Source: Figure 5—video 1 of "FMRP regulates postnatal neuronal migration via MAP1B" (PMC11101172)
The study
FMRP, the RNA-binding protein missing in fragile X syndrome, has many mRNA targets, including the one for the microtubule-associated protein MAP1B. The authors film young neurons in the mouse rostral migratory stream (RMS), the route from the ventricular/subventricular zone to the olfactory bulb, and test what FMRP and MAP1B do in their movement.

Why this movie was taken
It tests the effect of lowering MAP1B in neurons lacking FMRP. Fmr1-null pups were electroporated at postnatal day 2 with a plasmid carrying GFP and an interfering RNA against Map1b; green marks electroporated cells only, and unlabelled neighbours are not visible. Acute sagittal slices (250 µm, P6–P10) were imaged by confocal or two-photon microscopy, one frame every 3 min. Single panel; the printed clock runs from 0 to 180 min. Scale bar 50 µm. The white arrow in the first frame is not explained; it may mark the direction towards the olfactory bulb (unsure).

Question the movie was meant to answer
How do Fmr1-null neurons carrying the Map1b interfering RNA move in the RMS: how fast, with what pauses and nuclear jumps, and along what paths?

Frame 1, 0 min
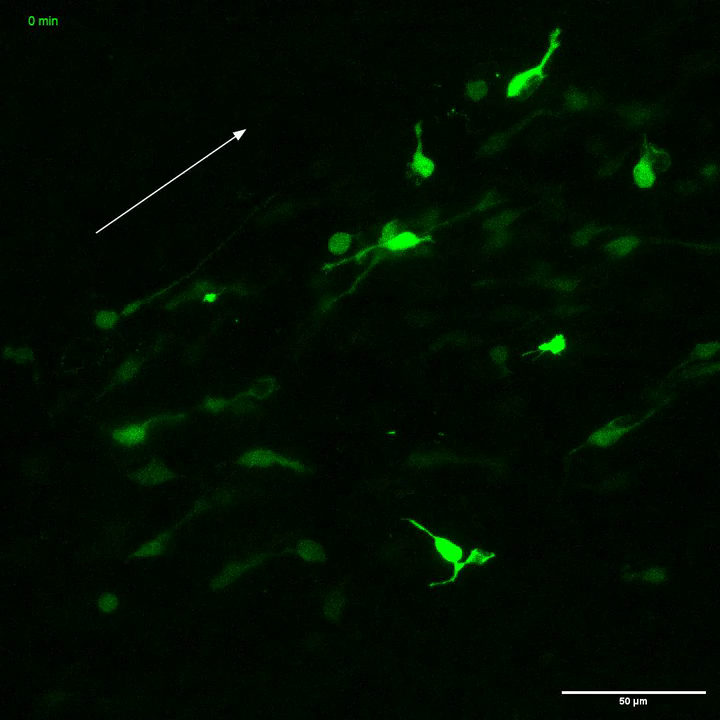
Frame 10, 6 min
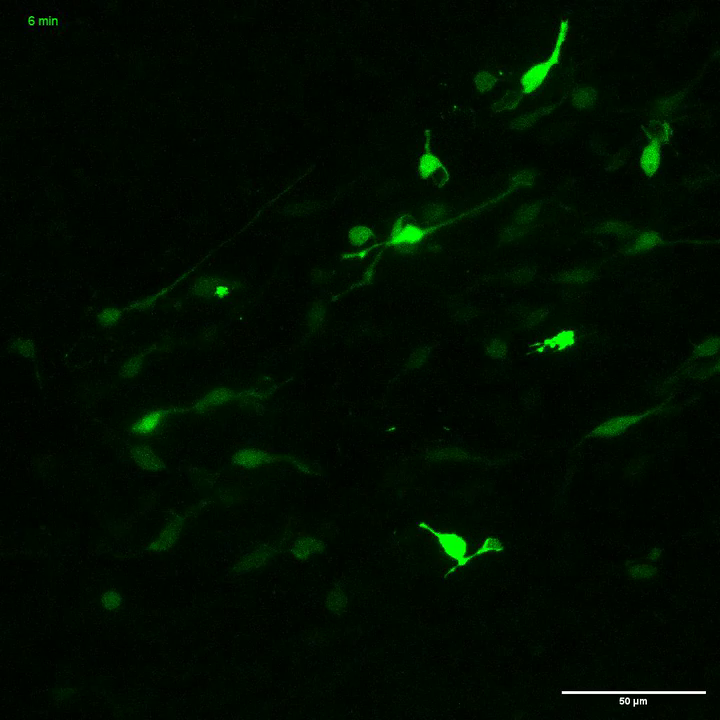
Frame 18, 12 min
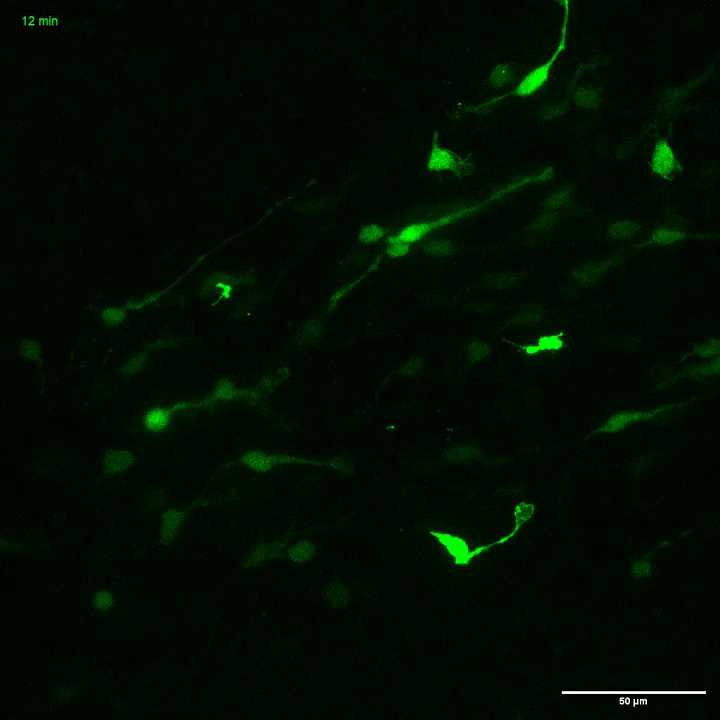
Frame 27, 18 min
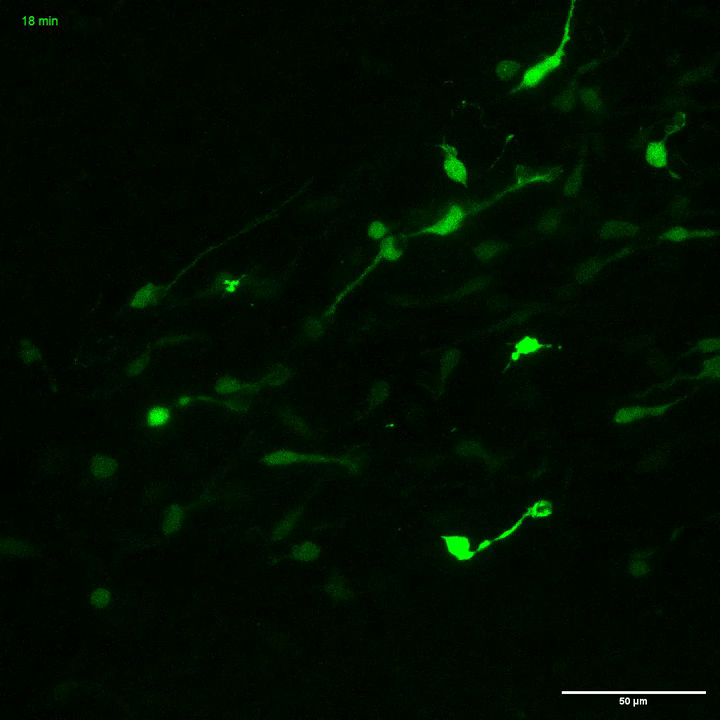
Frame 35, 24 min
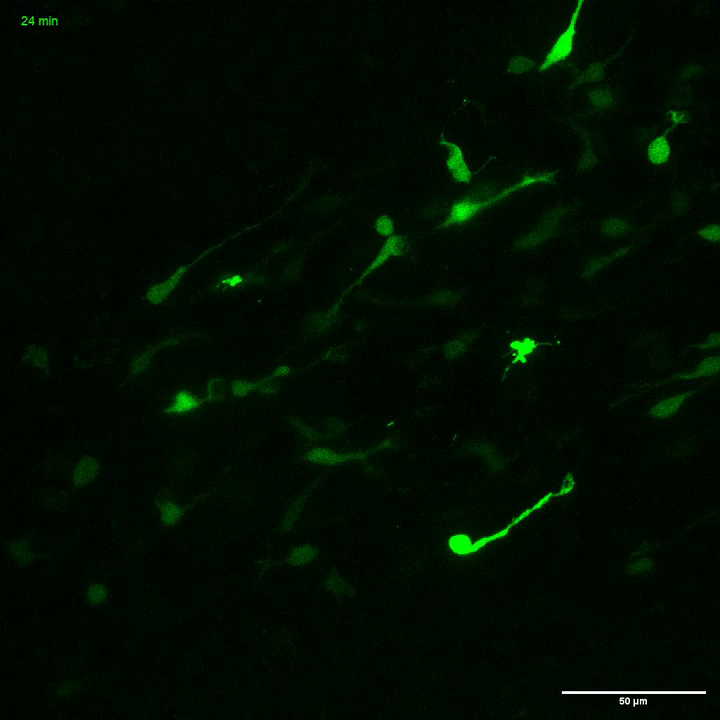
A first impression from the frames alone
One cell switches from lobed and compact to a thin crawler with no evident nuclear bulge, then back to compact. Seen: the cell is compact, lobed and spiky for about 42 min, then flows into a thin process, stretches to a beaded strand with a splayed rear-directed front, crawls against the arrow, and compacts again at about 129 min. From then it only reshapes. The notes measured its widest part at 2-4 µm when stretched, against 5-6 µm for neighbouring somata. Its front grows first and its back releases later in large retractions, with no soma jump. Inference: this resembles mesenchymal or fragment-like crawling more than saltatory nuclear migration, so its displacement may not belong in neuroblast statistics. A nucleus squeezed or out of plane remains possible.

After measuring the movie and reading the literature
A small crawling body with no visible nucleus
In a movie of migrating young mouse neurons, one small bright body with no visible nuclear bulge unrolls into a thin strand, crawls about 100 µm the wrong way in three hours and balls up again; it may be a living piece of a cell, but no nuclear label was used to show this.

What cannot be tested comes first: the movie has no nuclear, microglial or death marker, so absence of a nucleus is an inference, and it rests on one object.

Migrating neuroblasts in the rostral migratory stream usually send out a leading process and then pull the nucleus forward in jumps. One bright object here behaves differently. It begins as a lobed ball, flows into a thin extension at about 42 min, spends 80 min as a strand with a ruffling, splayed front, and balls up again at about 123-129 min. It covers 100 µm net in 3 h at 166° to the arrow. The first reader's description holds, with two corrections: it drifts 18 µm while still compact and creeps 14 µm after compacting.

The key measurement is whether a cell body travels in the strand. One equally saturated neuron in the same field keeps a ridge of at least 5.29 µm at 61 of 61 time points. The object is below that at 26 of 26 valid strand points, median 3.5 µm. Against this, a 3-3.5 µm bead often sits in its rear third, and some neighbours in the automatic list also measure 3.5-4.9 µm. From 42 to 90 min the front advances 50 µm and the back 27 µm; then the back gains 40 µm and the front 22 µm. This is front-led crawling with later rear release. Its centroid makes four steps above 6 µm, so 'no jump' applies only to a soma, which is not seen.

I favour a living anucleate fragment of a neuroblast (about 0.45). A smaller shape-changing body lies in the same field, and soma-less bodies appear in a control and another Fmr1-null slice, though none was shown to complete the cycle (0 of 3 movies). Slice damage or shedding is a possible, untested cause. A squeezed nucleus (0.25) and a microglial cell with neuronal material (0.2) remain open.

The paper does not mention such bodies. It tracked nuclei by hand and excluded cells with no 6 µm step. This object would pass that step rule by its centre; whether it was tracked is unknown, and one among 101 cells could hardly shift the medians of Figure 5 (inference).

Anuclear neutrophil cytoplasts crawl in living lung, whereas a review of enucleated cell lines says 3D migration needs the nucleus. I found no open report for neuroblasts. This is a candidate new case of a known kind. A nuclear label with a microglial stain would settle it.

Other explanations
1. Intact nucleated neuroblast with nucleus squeezed into a rear bead or out of plane, about 0.25. For: bead of 3-3.5 µm often in the rear third; some neighbours also narrow; motile SVZ cells are reported to change shape dramatically (PMC2780296). Against: no bead stands out by eye at 111-114 min; the followed neuron never falls below 5.29 µm.
2. Microglia or macrophage containing GFP material, about 0.2. For: lobed, ameboid form and direction against the stream; ameboid microglia contact RMS neuroblasts in the first postnatal week and hold neuroblast material in phagocytic cups (PMC9910579). Against: seemingly even bright GFP rather than inclusions (though saturation limits this); small; it should also have a nucleus.
3. Dying cell, about 0.07. For: lobed form, bright dots left behind at 45-66 min. Against: 70 µm polarised crawl with a ruffling front.
4. Artefact (drift, splice, two objects confused), about 0.03. Against: continuous from one 3-min step to the next; the bright neuron moves about 90 µm along the arrow meanwhile (a check kymograph), so it is not field drift.

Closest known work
Nearest: PMC13419584 (opened; preprint): anuclear neutrophil cytoplasts in living lung move slightly faster, more persistently and with more shape change than nucleated cells. Same: motile anuclear body in tissue. Differs: neutrophils, nuclear dye used, many cells. What is left as new here is only the candidate setting: a possible neuroblast-derived case in the RMS, n = 1, without a nuclear marker.
PMC7500557 (opened): cites Graham 2018 and Goldman 1973 (not opened) for enucleated cells migrating in 1D and 2D, and says the nucleus is required for 3D migration, which is a point against my reading in a 3D slice.
PMC2780296 (opened): cites earlier two-photon work in which a third of motile SVZ cells explore locally and motile cells change shape dramatically. Same: shape switching in slices. Differs: whole cells.
PMC9910579 (opened): ameboid microglia in the postnatal RMS; supports a rival.
PMC4552846 (abstract only): anucleate Dictyostelium and leukocyte fragments bleb.
Searches for anucleate neuroblast fragments or detached leading processes found none; the search covers titles and abstracts of open papers only.

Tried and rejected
Automatic search for thin bright objects in all four movies: not specific, since it flags leading processes and partly focused cells (thin: 111 of 483, 230 of 576, 117 of 514, 541 of 1124), so it gives no rate and shows that thinness in single frames is common. Automatic tracks of look-alikes jumped to neighbours and were used only before the jump. Red channel of the centrin movie: no evident spot in the strand, but too noisy to show absence. Volume as proof of no nucleus: rejected, dim neighbours nearly overlap. A specific effect of FMRP or MAP1B loss: not supported, a similar small body is in the control movie. The small second body does not quite stay put: its listed positions shift by about 19 µm over the movie.

